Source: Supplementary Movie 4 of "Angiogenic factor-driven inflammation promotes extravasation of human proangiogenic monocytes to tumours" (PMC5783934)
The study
The authors ask how human monocyte subsets leave the blood to enter tumours. In culture, they perfuse isolated human blood monocytes over a monolayer of human umbilical vein endothelial cells (HUVEC) pre-stimulated with cytokines, and film them.

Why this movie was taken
It shows monocytes on endothelium stimulated with an inflammatory cytokine plus an angiogenic factor (most likely TNF + VEGF-A, for 6 h; the movie's legend does not name the exact mix). A companion movie shows conventional inflammatory stimulation. Single zoomed field, phase contrast with fluorescence overlay: red marks CD16+ monocytes (labelled anti-CD16 antibody); CD16- monocytes have no red. The endothelium is the background. The authors' phase-contrast key: bright, captured monocyte; grey to darker body with bright edges, crawling on top; completely dark and flat, beneath the endothelium. By the methods, flow is continuous (0.05 Pa), with monocytes delivered from about 1 min for 5 min, then buffer only. One frame every 15 s; printed clock 0 to 29 min 45 s. Scale bar 20 µm.

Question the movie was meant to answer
What do CD16+ and CD16- monocytes do once they reach this endothelium, and how do the two compare over time?

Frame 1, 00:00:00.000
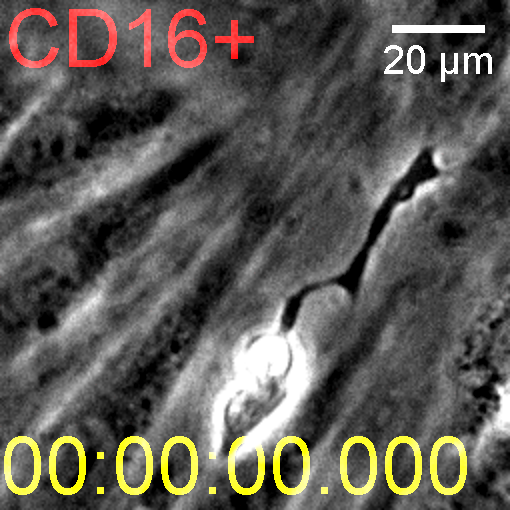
The endothelial monolayer stands in for an inflamed, angiogenic vessel wall, and at clock zero it has no identifiable monocyte on it. HUVECs lie as long, roughly parallel cells with granular cytoplasm around their nuclei, and no CD16 signal is present, as expected if perfusion begins at about 1 min.

In other work, TNF makes endothelium display E-selectin, VCAM-1, ICAM-1 and chemokines, so that flowing monocytes are captured, arrest through integrins, crawl and may cross at junctions. VEGF-A loosens junctions and could alter which steps follow. CD16+ monocytes are known for crawling along and patrolling vessel walls, whereas CD16- classical monocytes are the usual recruits to inflamed tissue. The experiment asks whether each subset, once captured under 0.05 Pa flow, stays on top or passes beneath this endothelium.

Two structures already interrupt the monolayer. A dark, sinuous strip about 50 µm long is probably a gap between endothelial cells or a thin retracted process. The bright, raised body at its end, about 30 µm long and unlabelled, is probably an endothelial cell rounding up or debris, though a CD16- leukocyte cannot be excluded. The strip's darkness should not be read as transmigration, because no monocyte has been seen to arrive.

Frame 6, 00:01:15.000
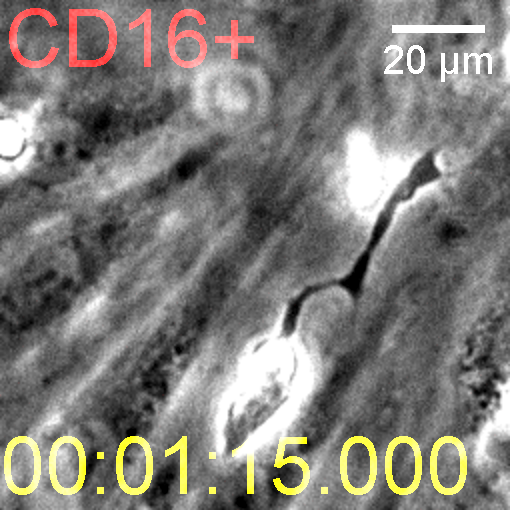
The endothelium has begun to capture cells from the flow, so the recruitment cascade has reached its first step. A round, bright cell appears at the upstream or lateral margin of the field (flow direction is not yet evident) by 0:45 and holds its place through 1:15. Staying put for 30 s against shear suggests firm arrest, probably by integrins binding ICAM-1 or VCAM-1 after selectin capture. It carries no visible CD16 signal, so it is provisionally a CD16- monocyte; its arrival slightly precedes the nominal 1 min start of delivery.

At 1:15 a second unlabelled bright body, nearly 20 µm long, lies beside the dark strip. It may be a monocyte just landing or still moving, since its outline is blurred; one frame cannot establish adhesion. A faint ringed object nearby is probably a cell above the focal plane. A small particle seen only at 0:45 was gone by 1:00.

No cell shows crawling or crossing yet. The strip persists almost unchanged, supporting its being a pre-existing feature of the monolayer.

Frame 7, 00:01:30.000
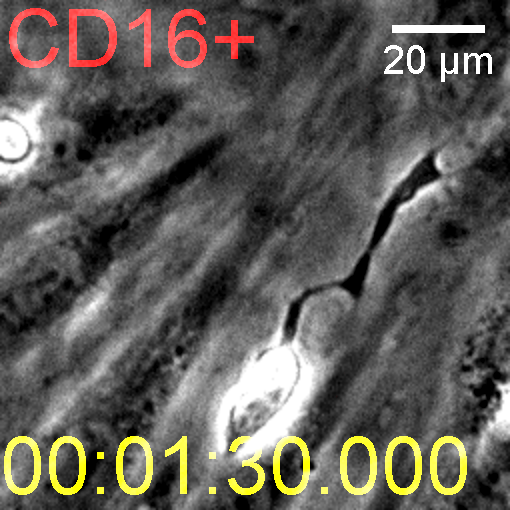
The endothelium keeps one monocyte while at least two other cells pass by or fail to hold, so contact with this surface does not always become firm arrest. The unlabelled bright body beside the dark strip and the faint ringed cell are both gone after 15 s. The first is therefore better read as a cell in transit or briefly tethered than as one landing; its blurred, elongated outline fits movement during the exposure, though defocus could also contribute. The ringed cell was probably carried past above the monolayer.

The round cell at the edge of the field stays essentially in place, now for about 45 s, which strengthens the case for integrin-mediated arrest. It is still bright, rounded and without CD16 signal, so it has not visibly spread or begun to crawl. The dark strip did not change as the bright body came and went, so it gives no evidence of crossing.

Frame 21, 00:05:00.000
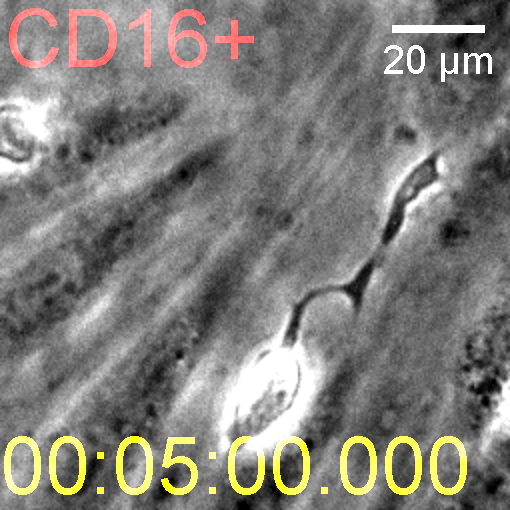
The arrested monocyte has moved past simple capture and reshapes reversibly on the endothelium. It loses its compact, bright rounded form by 2:00, becomes an irregular body that is darkest from about 2:30 to 4:00, then brightens again and is ringed by light at 5:00. That cycle fits spreading and polarisation followed by retraction, probably through actin remodelling after integrin engagement, and it shows that darkening alone does not mean transmigration. The cell stays near its arrest site at the field edge, so sustained crawling is not shown.

Capture remains inefficient here: single unlabelled bright cells appear at 3:00, 3:30, 4:00 and 4:30, and none is still present by 5:00, so they were probably in transit or only briefly tethered. No CD16+ monocyte has appeared yet.

The endothelial strip now pales and thins at its narrow waist, which would suit a gap starting to seal as neighbouring cell edges advance. Overall contrast also drops at 5:00, so that closure is tentative.

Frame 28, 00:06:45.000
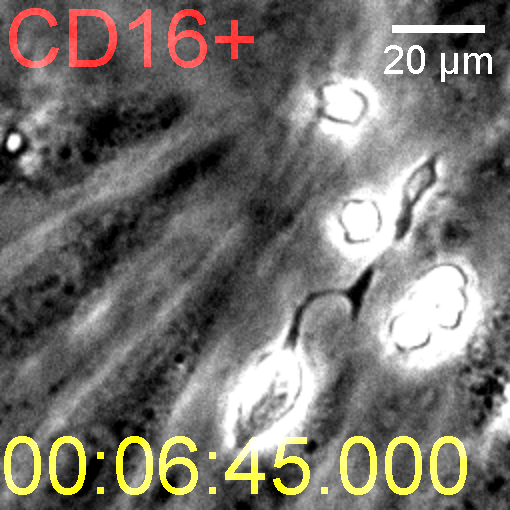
The endothelium is now capturing cells in a burst, near the nominal end of monocyte delivery. Cells pass as streaks until 6:15, when one round cell settles beside the strip; it shifts about 6 µm by 6:30, then only about 1 µm by 6:45. This slowing fits rolling or tethering that gives way to integrin-mediated arrest. A second cell farther along creeps about 2 µm between 6:30 and 6:45. A cluster of probably three cells seems to travel nearly 30 µm over those same 15 s, suggesting rolling with weaker attachment; shared motion and streak axis suggest flow from the rounded endothelial body toward the strip's far end. All remain bright and show no CD16 signal, so provisionally CD16- and captured, not crossing.

The earlier edge monocyte rounds up bright by 5:45, then its bright body dwindles in place from roughly 7 µm at 6:15 to under 4 µm at 6:45. Shrinking on the spot, rather than being swept off, suits passage beneath the monolayer better than detachment, although no dark sheet is clear yet and the cell lies at the field edge.

The strip's waist looks interrupted, but the neighbouring cell's halo may hide it; sealing remains unproven.

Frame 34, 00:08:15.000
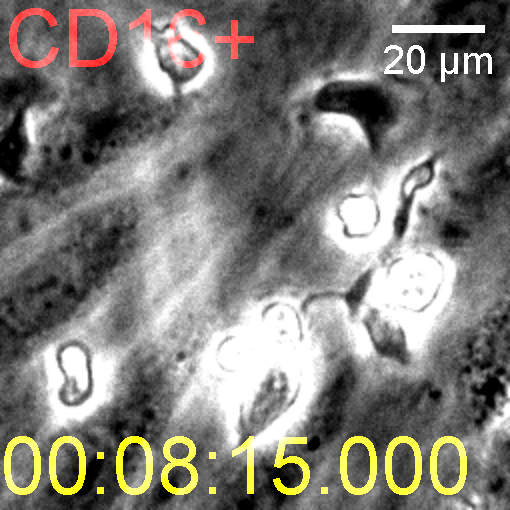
A captured monocyte now flattens abruptly, the first candidate for crossing this endothelium. The cell that had been creeping beyond the strip loses its bright rounded form at 7:00, is grey with a dark leading part by 7:15, and is compact and almost black by 7:30, close to 20 µm long and without CD16 signal. A bright crescent stays along its inner edge, however. By the authors' key a dark body with bright edges is crawling on top, so it may have flattened on the surface rather than squeezed through a junction.

One cell of the cluster has separated into a grey, angular body, consistent with crawling or probing. The others stay bright and nearly in place, so the cluster has arrested. The monocyte beside the strip has not changed, so arrest does not set a fixed time to flattening. New cells still attach: two on the rounded body, and at 8:00 a bright, soon bilobed cell on open endothelium.

A dark, flat region spreads at the lateral edge from 7:15, where the earlier edge monocyte's bright body had shrunk away. That cell has therefore probably crossed, although a newcomer is possible. The monocyte captured beside the printed label shows no CD16 signal where it clears the letters.

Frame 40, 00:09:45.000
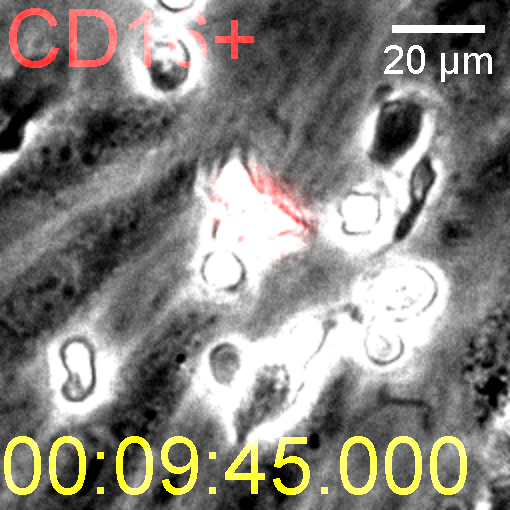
The endothelium meets its first visible CD16 signal at 9:45, along the edges of an irregular, roughly 25 µm body that was absent 15 s earlier. That is large for one monocyte, so it may be a clump or debris, with a rounded cell apparently alongside. One frame cannot show adhesion.

The CD16- monocyte that turned dark at 7:30 moves about 10 µm in 90 s and contracts from a bent shape into a compact block. It is still almost black, but the bright band along its edge grows and its interior starts to pale by 9:45, so it may be crawling on the surface rather than migrating beneath. Either way, flattening has not ended its motility.

Other cells change shape reversibly. The two on the rounded body turn grey or dark by 8:45, then one brightens by 9:30 and the other pales by 9:45. The cluster's angular grey cell darkens, then rounds up bright, so it was probably spreading or probing, not crossing.

CD16 shows on the edges of this body but not in its saturated bright centre. The bright cells captured earlier have no signal on their grey rims, which supports calling them CD16-.

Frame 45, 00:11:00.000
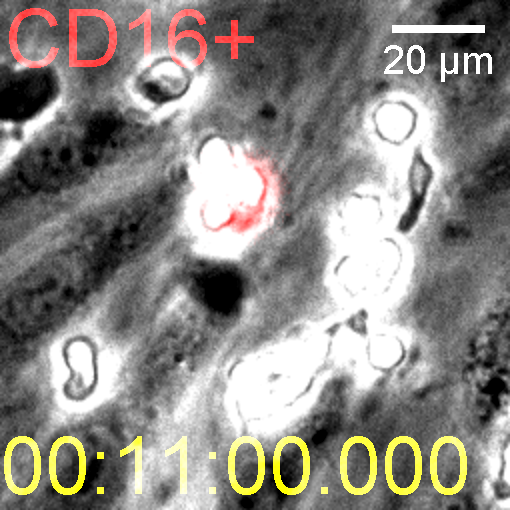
A second CD16- monocyte flattens rapidly, this time in visible stages. The rounded cell beside the CD16+ body puts out a small dark foot at 10:00 and stretches along it by 10:15. At 10:30 only a shrunken bright bulb remains above a faint fan, and by 10:45 the cell is wholly dark, spreading to about 12 µm by 11:00. This could be a lamella pushing under the monolayer and drawing the body after it, or the cell flattening thinly on top; 15 s of darkness cannot decide. The dark cell shows no CD16.

The CD16+ body has held against flow for 75 s, so it is adherent. It compacts to about 18 µm and stays bright on top; its lobes suggest a clump including at least one CD16+ monocyte.

The monocyte that flattened at 7:30 pales from 10:00 and is bright and round by 11:00, so it either re-emerged or had only flattened on top. In culture, classical monocytes can return from beneath endothelium (PMC5357784), though over a much longer period. Darkness needs to persist to prove crossing.

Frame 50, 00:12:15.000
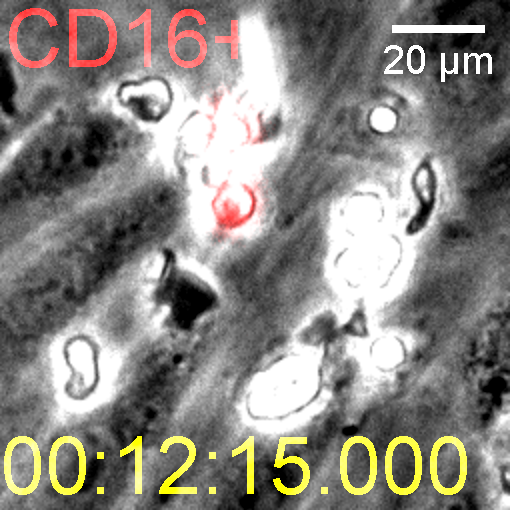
The endothelium is now holding CD16+ monocytes on its surface while unlabelled cells beside them flatten. The CD16+ body resolves into a cluster with at least two CD16-rimmed cells among unlabelled ones, and by 11:45 one stands out as a rounded cell about 9 µm wide with strong signal. Both remain rounded after more than two minutes, so they are captured but show no crossing. At 12:15 more cells join the cluster's other end beside a streaking cell; adherent monocytes may be catching passing ones, though firm attachment is unproven.

The CD16- cell that turned dark at 10:45 stays almost black and migrates about 7 µm, but it regains bright edges and extends a thin process by 12:00. That appearance fits crawling on top at least as well as migration underneath. A large dark cell also slides along and out at the lateral edge without rounding up, a better candidate for having crossed.

The monocyte that had re-brightened shrinks from about 9 to 6 µm across, with a faint fan spreading around it by 12:15. This is a different sequence from its first sudden darkening, and it is probably starting to cross. A grey body also spreads from the tip of the rounded endothelial body, perhaps a monocyte flattening there.

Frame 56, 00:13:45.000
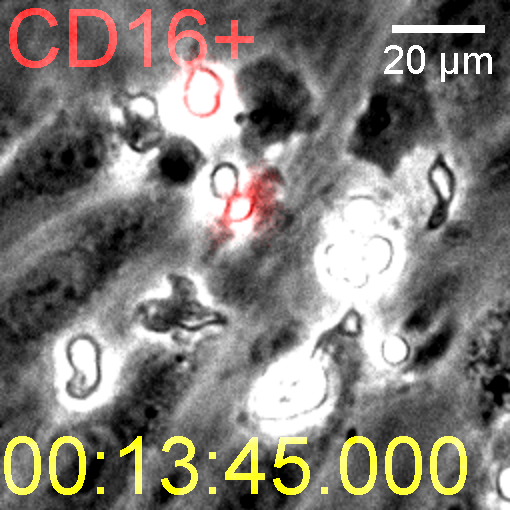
The endothelium now lets monocytes through, and a CD16+ cell starts to follow. The CD16- monocyte at the bulb-and-fan stage completes the sequence: its bulb nearly vanishes by 12:45, leaving a broad, ragged, moderately dark sheet about 18 µm wide that stays dark. A cluster cell does the same, draining a bulb into a fan by 13:15 and lying as a dark sheet by 13:30 without CD16 signal, so probably CD16-. Such neighbouring entries suggest a shared permissive junction, though none is visible. A second cluster cell darkens via a foot from 13:00, but it is small, compact and almost black, so it may have flattened on top.

The lower CD16+ monocyte shrinks from about 9 to 6 µm as a CD16-bearing fan widens beside it from 12:30. It is probably pushing a lamella beneath the endothelium, but is unfinished after 75 s. The other CD16+ cell stays bright and rounded on top.

The dark CD16- cell with the thin process brightens at 12:45, then becomes grey and angular, so it re-emerged or had only flattened on top. Cells that go back are compact and nearly black, whereas these two lasting sheets are larger and paler.

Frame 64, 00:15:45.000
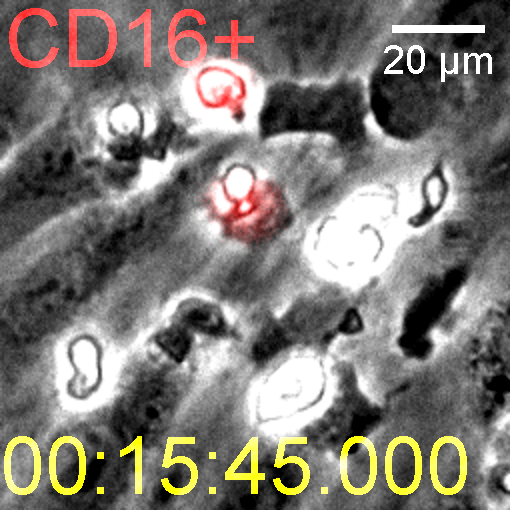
The endothelium now lets most of a CD16+ monocyte through, so crossing here is not exclusive to CD16- cells. The lower CD16+ cell's bulb shrinks to about 3 µm as its CD16-bearing fan fills into a dark, rounded disc by 14:45, reaching about 18 µm at 15:45. The remaining bright spot suggests a last part still above. This has taken over three minutes, against under a minute for the fastest CD16- cell, but one cell cannot set a subset rate. The upper CD16+ monocyte puts out its own CD16-bearing foot by 15:30, perhaps probing for an opening.

An unlabelled round monocyte also drains its bulb between about 13:15 and 15:15, into dark lobes that join as a body about 20 µm long by 15:30, probably crossing. The two large dark cells stay dark, reshaping and migrating, which strengthens the case that they are underneath.

The small, compact cluster cell brightens from 14:00, so it re-emerged or had only flattened on top; the grey angular cell likewise keeps cycling between bright and dark.

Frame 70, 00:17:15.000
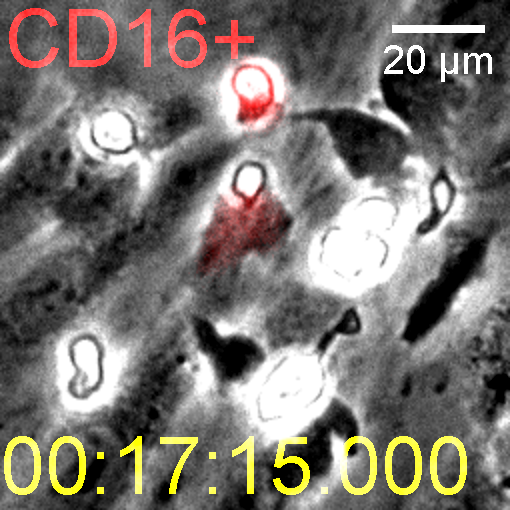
The endothelium has now probably let the lower CD16+ monocyte all the way through. Its last bright spot is drawn in by about 17:00, and the dark, CD16-bearing sheet lengthens to about 20 µm, extending a pointed process from 16:45. That suggests it is polarising to migrate underneath. Counted from its first fan, crossing took about four and a half minutes. The 7 µm bulb still touching it lacks a CD16 rim, so it is probably a neighbouring CD16- cell, although it could be an uncrossed part.

The upper CD16+ monocyte elongates, extends several feet between 16:00 and 16:45, shifts about 7 µm, then rounds up again over a small CD16-bearing skirt. This fits crawling and probing without commitment. The unlabelled cell with dark lobes near it also retracts and is bright and round by 17:15, so its entry was reversible.

CD16- cells that stay dark are highly motile: one moves about 14 µm in 90 s, trailing a thin tail. The grey angular cell is wholly dark from 16:45, but its earlier cycling makes crossing uncertain.

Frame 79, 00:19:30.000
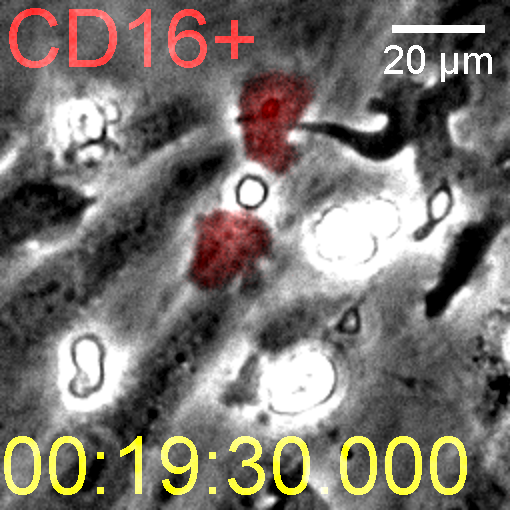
The endothelium now lets the upper CD16+ monocyte cross, and quickly. It is still bright and rounded at 18:00, but by 18:30 it is a CD16-bearing sheet around a small bright spot. The spot is no longer bright by 18:45, and the sheet reaches about 22 µm by 19:30. Its bulk therefore goes under in roughly 45 s or less, close to the fast CD16- cells. The lower CD16+ cell's four and a half minutes was thus not a subset limit; local opening or earlier probing may set the pace. A CD16 spot persists, perhaps folded membrane at the entry point.

The lower CD16+ cell separates from the small round bulb and draws in its pointed process while staying dark, so it is probably still migrating underneath. The separation supports that bulb being a CD16- neighbour.

CD16- behaviour stays mixed. The tailed dark cell moves away with its tail still extended, and another dark cell enters at the lateral edge. The angular cell narrows against the lower rounded body and is lost from view by 18:30; a bright bump stands there at 18:45 to 19:00, and a grey lobe spreads from it by 19:30. If these are one cell, its darkening reversed once more.

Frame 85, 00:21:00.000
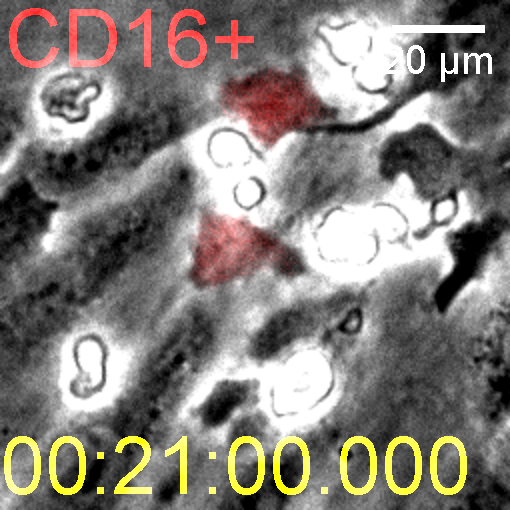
Both CD16+ monocytes now probably migrate beneath the endothelium, so crossing has not ended their motility. The upper one loses its central CD16 spot by about 20:30, which fits entry-point membrane being drawn in or spread out. It withdraws its lower lobe while broadening to about 23 µm along the neighbouring tail. The lower one becomes triangular and appears to extend a dark process of roughly 8 µm toward the bright cluster. Neither rounds up again.

The tailed CD16- cell separates from its dark neighbour by 20:15 and moves off, while its thin tail stays anchored near the upper CD16+ cell, probably because rear adhesions release slowly. The lobe that spread from the bright bump on the lower rounded body darkens, stays flat and moves away, so this CD16- monocyte may now be crossing after earlier reversals, if it is the same cell. Another unlabelled cell darkens by 20:30 but is ringed by a bright halo at 21:00, so it remains uncommitted.

Three round cells are present at 21:00 and may be late captures; one frame cannot show adhesion. Their rims carry no clear CD16 signal, so they are provisionally CD16-.

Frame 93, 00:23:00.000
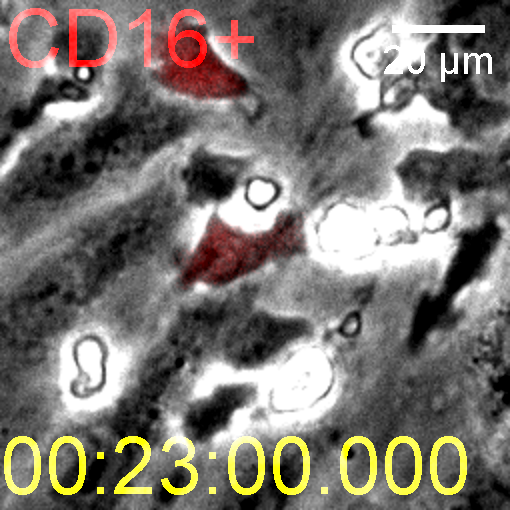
The endothelium now has a CD16+ monocyte travelling freely beneath it. The upper CD16+ cell moves about 18 µm in two minutes, roughly 9 µm/min. It stays dark and narrows into a tapered form with a faint looped process behind, probably a trailing uropod or retraction fibre. The lower CD16+ cell instead elongates to about 27 µm toward the bright cluster with little net travel. That process now carries CD16, confirming it belongs to this cell.

A monocyte between them flattens fast: still round and bright at 21:45, it collapses into a grey fan with a small bright spot by 22:00 to 22:30 and is a dark body about 12 µm wide, without CD16 signal, by 23:00. It is a CD16- candidate for crossing, but it has been wholly dark for too short a time to count. The small round bulb beside it, which earlier touched the lower CD16+ cell, has the same size and place as before, so it is a separate body. The haloed unlabelled cell also flattens and darkens but keeps a small bright bulb, so its entry is unfinished.

The anchored CD16- tail thins and recoils to a short stub by 22:15, supporting slow release of rear adhesions, although a newly arrived cell now overlaps the stub.

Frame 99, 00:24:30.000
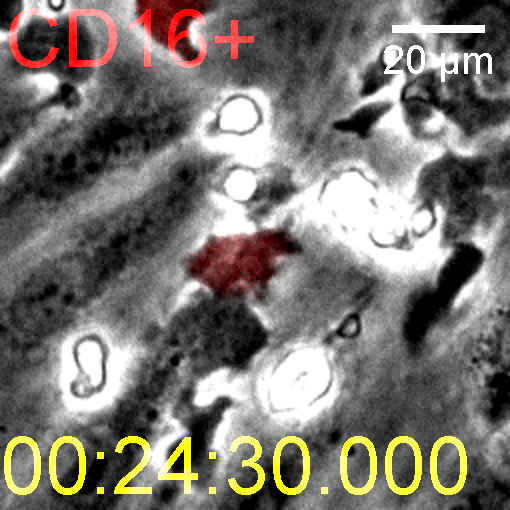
The endothelium still has the upper CD16+ monocyte migrating beneath it. Its rear advances about 14 µm in 90 s, still near 9 µm/min, and the cell is leaving the field. Its looped process detaches and stays behind as a shrinking dark remnant, probably membrane held by rear adhesions. The lower CD16+ cell makes no comparable run: it stretches to about 30 µm, its tip briefly forks, then it retracts and shortens to about 23 µm while staying dark.

Unlabelled cells keep entering. Under the scale label, a round cell keeps its bright form until 24:00, then collapses by 24:30 into dark parts with a small bright spot and no visible CD16, so it is probably crossing. Nearby, a dark foot lengthens from 23:15 into a 12 µm spearhead, perhaps a lamella pushing underneath.

The recently darkened CD16- cell thins at 23:30 and gains bright edges, while greyer material appears on the small round bulb's far side by 24:00. It may have slid past or under that bulb, but its fading darkness means it may not have crossed at all. A new round cell at 24:30 cannot yet be called adherent.

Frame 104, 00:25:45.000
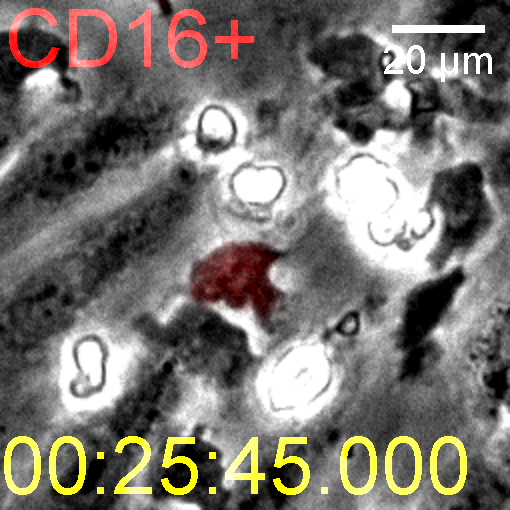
The endothelium now has unlabelled monocytes spreading beneath it near the scale label, while another monocyte backs out. The spearhead there broadens from about 25:00, and a second dark sheet about 15 µm wide spreads beside it by 25:30, both without CD16 signal. This fits lamellae pushing under and filling out, although a bright spot may mark an unfinished part.

Between the CD16+ cells, the greyed CD16- monocyte no longer shows as a separate dark body by 25:30. The material beside the small round bulb pales, and one bright outline about 12 µm long stands at the bulb's place. The monocyte has probably rounded up again on top, merging in outline with the bulb, so its dark phase did not end in lasting transmigration; the bulb extending and withdrawing its own lamella is the alternative. A round cell nearby holds on and creeps about 6 µm, consistent with slow crawling on top.

Beneath the monolayer, the upper CD16+ monocyte leaves the field with only a thin tail still visible. The lower one retracts toward 20 µm and pushes a lobe away from its former tip, so it is repolarising with little net travel. The dark CD16- cells also keep reshaping.

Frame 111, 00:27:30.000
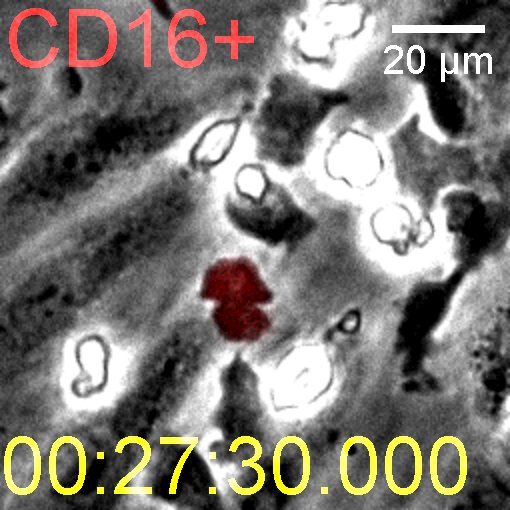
The monocyte between the CD16+ cells flattens again, so its withdrawal was only a pause. The bright outline there shrinks from about 12 to 7 µm while a dark fan without CD16 signal grows from 26:15 to about 19 µm wide. It is probably a CD16- cell pushing a lamella underneath. The bright bulb left beside it may be its uncrossed part, but it has the size and place of the small round cell that was there before, so crossing may be further along than the bulb suggests. Its nearby neighbour turns grey and spindle-shaped by 26:15, then brightens again by 27:15, suggesting crawling or probing on top.

The two unlabelled cells near the scale label have lost their bright spot and separated. One moves about 12 µm in the last minute while dark, supporting completed crossing. A grey sheet also spreads beside the bright cluster from 26:30, perhaps a flattening monocyte, though exposed endothelium remains possible.

The lower CD16+ cell pivots into a two-lobed form with only about 5 µm net shift, whereas its dark CD16- neighbour narrows and moves roughly 15 µm away, so motility beneath varies between cells.

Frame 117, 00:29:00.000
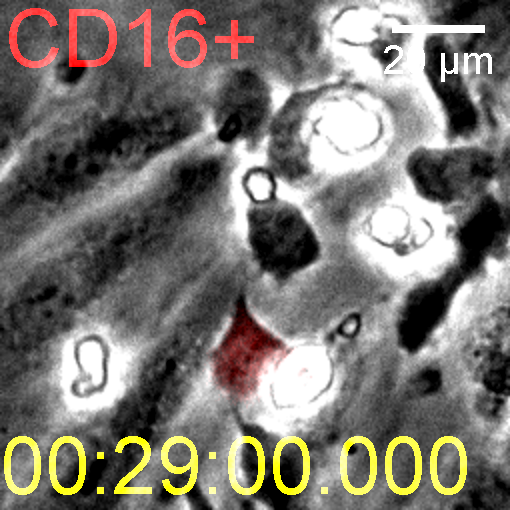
The endothelium now lets the spindle-shaped, crawling monocyte through quickly. Its bright body starts to shrink at 28:30 as a faint patch spreads beside it, and by 29:00 a dark sheet about 15 µm long lies there with a remnant of roughly 6 µm. The sheet carries no CD16, so this is probably a CD16- cell crossing after probing on top, with the remnant still to follow. Next to it, the other CD16- cell's fan fills into a dark body about 15 µm wide. The bulb beside that body regains the dark outline and the 6 to 7 µm size it had some minutes earlier, which favours a separate small round cell over a part held up in crossing.

The lower CD16+ monocyte moves about 12 µm toward the rounded endothelial body, tapering behind. It has repolarised for directed migration, so its earlier low displacement was a pause.

The grey sheet beside the bright cluster compacts into a dark body, supporting a monocyte over exposed endothelium. Another dark cell curves around a round cell shifting toward it, possibly lying partly underneath. Several bright cells stay on top.

